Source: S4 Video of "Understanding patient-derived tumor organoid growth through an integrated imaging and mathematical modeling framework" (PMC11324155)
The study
The authors grow organoids from the colorectal tumours of three patients (coded UK, UP and US), image them repeatedly without labels, segment and track them with a neural network, and fit mathematical growth models to the individual organoids.

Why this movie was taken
It illustrates the segmentation and tracking for the US line (stage 2 colon tumour); the other two patients have matching movies. Dissociated single cells (1,000 per well) were seeded in basement membrane gel in a 96-well plate; Day 0 is after 4 days of culture. Single panel, brightfield (transmitted light) on a confocal microscope; each image is a 2D extended-focus projection of a z-stack. There is no fluorescent marker. Overlays, where present, are software labels: blue for organoids classed as live, green lines for tracks; none is visible in the first and last frames supplied. Imaging was on Days 0, 3 and 5; the file has 7 frames, so how frames map to days is unsure. No clock or scale bar is visible in those two frames.

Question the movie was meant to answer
How do the size and shape of individual US organoids compare between Day 0 and Day 5, and can each be followed over time?

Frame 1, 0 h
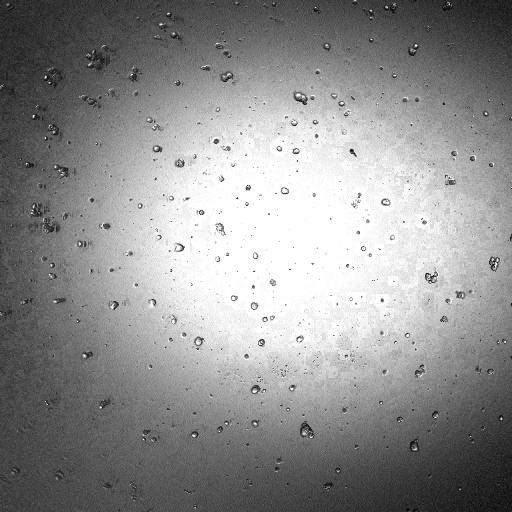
These are colorectal cancer cells from one patient's stage 2 tumour, seeded as single cells in basement membrane gel, where each survivor can found its own organoid. In such cultures generally, laminin and collagen in the gel engage integrins and support survival, stem-like tumour cells divide, and E-cadherin holds the daughters together as a compact ball that may later polarise around a lumen. Because each organoid stays roughly where it was founded, the experiment can ask how individual size and shape change over five days, and how much growth differs between organoids of one tumour.

The population is at an early, already uneven stage, presumably Day 0, four days after seeding. Most bodies are small, smooth and round, many about 25–45 µm wide, so many are probably already clusters of a few cells, while a few are two to three times wider. Some of these larger ones are compact, whereas others are lobed, with separate rounded units still distinguishable. The lobed ones could be clonal growth not yet compacted, cells that aggregated, or neighbours at different depths overlapping in the projection. No clear lumen is resolved. The many tiny dark specks are probably dead cells or fragments left from dissociation, but without a viability marker, one frame cannot separate dormant cells from dying ones.

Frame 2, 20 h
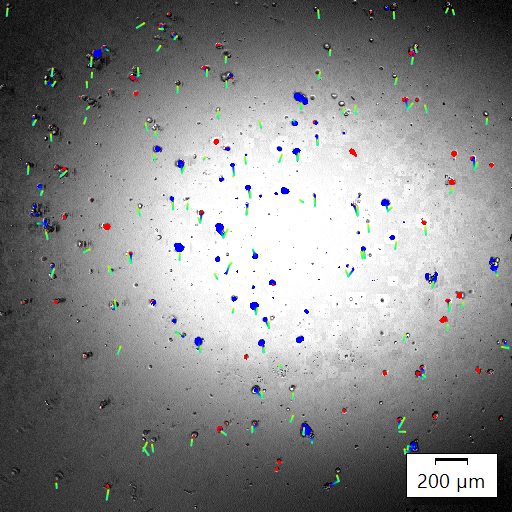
The organoids have not visibly changed: each one, down to its lobes and neighbouring specks, matches the previous frame, so this is almost certainly the same Day 0 image with software labels added, not 20 hours of growth. The scale bar confirms that many round bodies are about 25–45 µm wide and the largest roughly 80–100 µm, which fits multicellular clusters. Some of the specks, at 10–15 µm, could be single cells that never divided, or debris.

The live label does not simply follow size. Of about thirty bodies wider than 60 µm, only about half carry a live area; others have a second label, presumably dead, or none. Labels are also split among the smaller bodies. That could reflect survivors proliferating while others stall, but the live class clusters in the brightly lit centre and the large lobed clusters in the dim margin are mostly missed or only partly covered, so illumination probably biases it. The tracks mostly share one direction, suggesting displacement of the gel or plate between imaging days more than active migration. In this earliest session they already extend away from the organoids, so they must include later positions.

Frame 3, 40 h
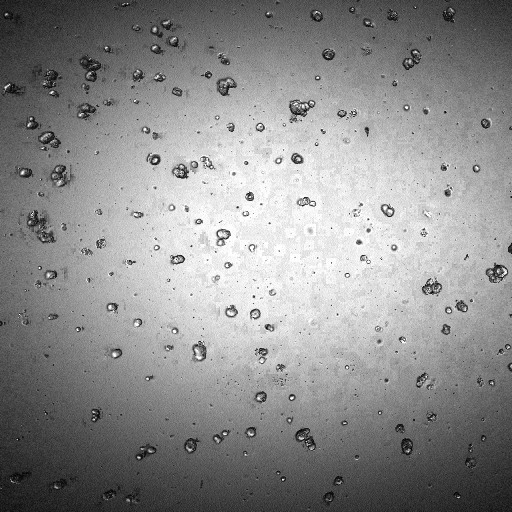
The founding clones have now grown, unevenly: this is a new imaging session, probably Day 3. Of 75 bodies that could be matched, about a third widened at least 1.5-fold and about a quarter barely changed, whatever their starting size. Single cells of one colorectal tumour line can likewise differ widely in growth (PMC9883198). Two lobed clusters near one edge widened from roughly 65–90 µm to 120–130 µm, which suggests division outpacing cell loss.

Lobes can arise without neighbours joining: an isolated, nearly round body about 50 µm wide is now two rounded units pressed together, probably separate growth centres within one founder. Other bodies look ragged and granular. One that was smooth and round is now a loose clump, probably shedding or fragmenting cells.

Organoids and surrounding specks shifted together by about 55–60 µm, which supports gel or plate displacement over migration. At least two bodies moved a further 50–65 µm relative to the specks around them, one of them toward a smaller neighbour; gel deformation at another depth, pulling or migration could explain this.

Two nearby bodies with the second label seem to have enlarged and roughened, so my reading of that label as dead is unreliable. Bright centres with dark rims could be lumens, or simply refraction.

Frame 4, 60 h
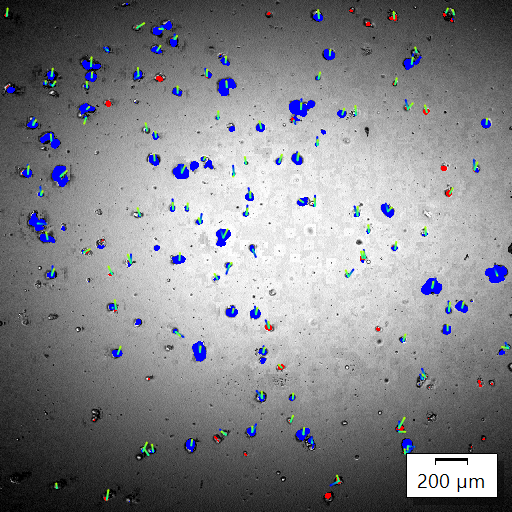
The organoids show no growth or death over this interval: outlines, lobes and surrounding specks match the previous frame, so this is the same image, presumably Day 3, with software labels added.

The labels sharpen the picture of uneven fates. The large lobed clusters near one edge, about 125–135 µm across, are almost fully covered as live, as expected for survivors that kept proliferating. Where touching neighbours share one live area, fusion would register as growth just as division does. The two enlarged bodies that carried the second label at Day 0 are now classed live, together with a small body beside them. Their growth and this switch show that the second label did not mark death. Several ragged, granular bodies carry only patches of the second label or none, which fits probable cell loss but is not a viability test.

Live organoids are now marked well out toward the edges, weakening my concern about illumination bias, although dim corners remain sparsely labelled. The tracks are the same lines drawn at Day 0, so they give no new evidence on movement. Most are roughly parallel, as gel or plate displacement would produce. The bent or diverging ones among close neighbours could be local gel deformation or identity errors, so they are not good evidence of migration.

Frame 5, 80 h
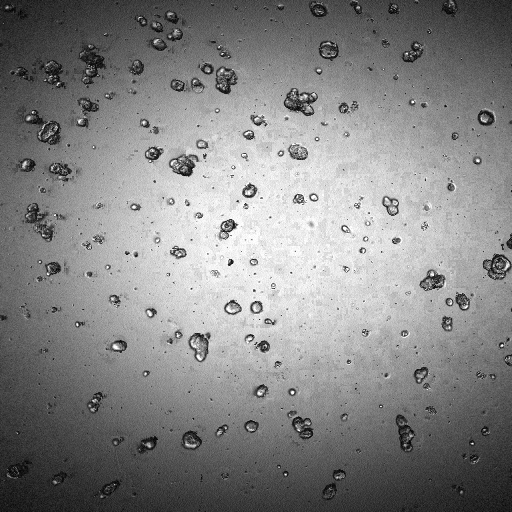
The larger organoids have kept growing since the last imaging session (this is presumably Day 5), but growth is concentrated in some: about half of the matched bodies widened by less than a tenth, and few by half or more. The two lobed clusters near one edge widened from about 125–135 to 155–170 µm, which suggests division is still outpacing loss. One has a rounded unit whose concentric inner boundary is now clear, possibly polarised epithelium around a lumen, though overlapping lobes could look the same. The isolated two-lobed body has three lobes, with no neighbour close enough to have joined it.

Neighbours are also joining. Two bodies previously about 120 µm apart, centre to centre, now form a beaded chain some 230 µm long. The lower one, which had already moved closer by Day 3, grew longer and lobed until it met the upper. Cadherin adhesion may help, but the projection cannot prove fusion. Tracking them as one organoid would overstate clonal growth.

Fates remain uneven among the ragged bodies. One knobbly body is now smoother, three-lobed and about 90 µm across, while the granular fragment beside it stayed small and separate. The once-smooth body that became a loose clump has faded without growing, as expected if it is disintegrating. Organoids and specks moved back together by about 35–40 µm, opposite to the earlier shift, which strongly favours gel or plate displacement.

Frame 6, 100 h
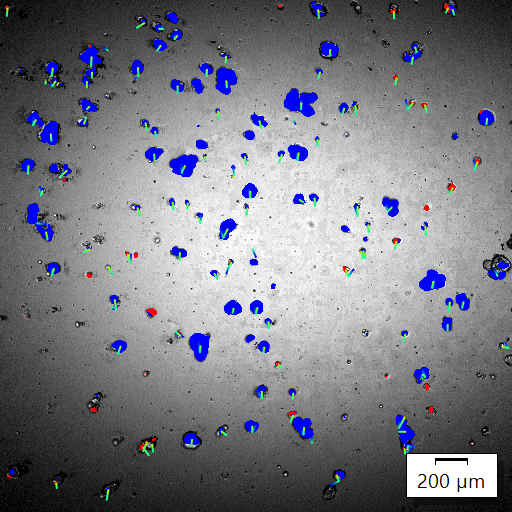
The organoids did not grow, join or die over this interval: outlines, lobes and specks match the previous frame, so this is the same image, presumably Day 5, with software labels added.

The labels fit a split population. Most large lobed organoids are now covered as live, consistent with sustained proliferation, while many small granular bodies carry the second label or none. The smoother three-lobed body is classed live, while the granular fragment beside it carries the second label. The beaded chain's upper member, which carried that label at Day 3, is now live, another sign that the class does not mark irreversible death.

The chain's upper and middle parts share a continuous live area, although more than one track lies within it, and its lower end is split off. Its founders are thus only partly separable, and contact cannot be told from fusion. The organoid with the concentric inner boundary is covered only at its core and lower lobe, so the measurement would understate one of the best growers. A lumen-like architecture could confuse the network, but so could its size: the matching movies of the other two patients also leave some of their largest organoids partly or wholly uncovered.

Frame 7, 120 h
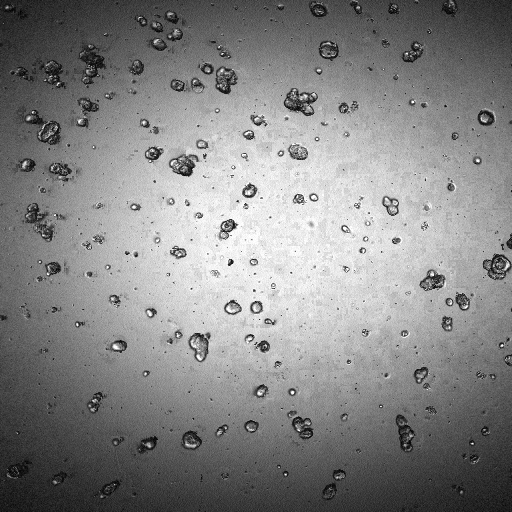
The organoids did not grow, join or die over this interval: outlines, lobes and specks match the previous frame, so this is the same image, presumably Day 5, with the software labels removed.

The bare tissue shows how incomplete the joining is. The beaded chain still has dark constrictions between its rounded units, so the continuous live area made it look more fused than it is. Likewise, a nearby cluster covered by one live patch is visibly several units pressed together. The units have probably adhered or simply touch, without remodelling into one smooth epithelium; overlap in depth remains possible.

The organoid at the edge keeps its concentric inner boundary beside solid-looking lobes, consistent with a lumen in one unit only, but not proof of it. Across the population, large lobed organoids coexist with small round or granular bodies, the uneven outcome expected if only some founders sustained division.

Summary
Colorectal tumour cells seeded singly in basement membrane gel found separate organoids, whose size reflects the balance of division and cell loss. In such cultures generally, matrix supports survival and cadherin adhesion holds daughter cells together. The seven frames hold three distinct images, presumably three imaging sessions: 0–20 h (Day 0), 40–60 h (Day 3) and 80–120 h (Day 5); changes within a session are only software labels.

At 0 h most bodies were small and round, many probably already multicellular, with a few larger lobed clusters. By 40 h about a third of matched bodies had widened at least 1.5-fold while about a quarter barely changed. Two lobed clusters widened from about 65–90 µm to 120–135 µm, then to 155–170 µm by 80 h, suggesting division outpaced loss. At least one smooth body became a loose clump by 40 h and faded by 80 h, probably disintegrating. By 80 h some neighbours had come into contact, including a beaded chain still constricted between units at 120 h. Organoids and specks shifted together by about 55–60 µm, then partly back, which points to gel or plate displacement; at least two bodies also moved 50–65 µm relative to nearby specks, cause unknown.

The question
The movie answers it partly. Unlabelled frames at 0, 40 and 120 h show that many US organoids grew: of 64 bodies matched from first to last session, about half widened at least 1.5-fold, a fifth at least doubled, and over a quarter barely changed or shrank. Shape diversified: some stayed smooth and round, while others kept or gained lobes. In the matching movies the UP organoids look mostly smooth and round, and many large UK ones strongly lobed; US contains both forms.

Many well-separated organoids can be followed, but not all. The tracks are one full set of lines drawn at 20, 60 and 100 h, so they do not show motion building up. Touching neighbours share live areas, one large organoid is only partly covered, and some bodies switch from the second label to live while growing. Two-dimensional projections cannot give true volume, and the assignment of frames to days is inferred.

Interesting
First, small founders can become large, smooth organoids. At least three isolated round bodies, about 40–50 µm wide at 0 h, reached roughly 110–125 µm by 80 h, one with a pale centre inside a thick rim. Starting size did not predict growth among matched bodies. Cells of one colorectal tumour line can differ in proliferation more than in survival (PMC9883198), but lumen swelling could also contribute. I am fairly confident of the enlargement, not of a lumen. EdU labelling with actin and apical-marker staining in 3D would test this.

Second, lobes can form within one isolated founder. A nearly round body about 50 µm wide became two-lobed by 40 h and three-lobed by 80 h with no close neighbour, so lobing need not mean fusion. It may reflect several growth centres or weak compaction. My confidence is moderate, because the first body could already have held two cell groups. Hourly 3D imaging of mosaically labelled founders would test it.

Third, neighbours join without rounding up. The chain's lower member first moved closer, from about 180 to 120 µm, then grew into contact. The units may be adherent but unable to remodel, or merely overlapping in depth. Contact is likely, fusion uncertain. Mixing differently coloured clones and staining E-cadherin and laminin at the interface would distinguish these.

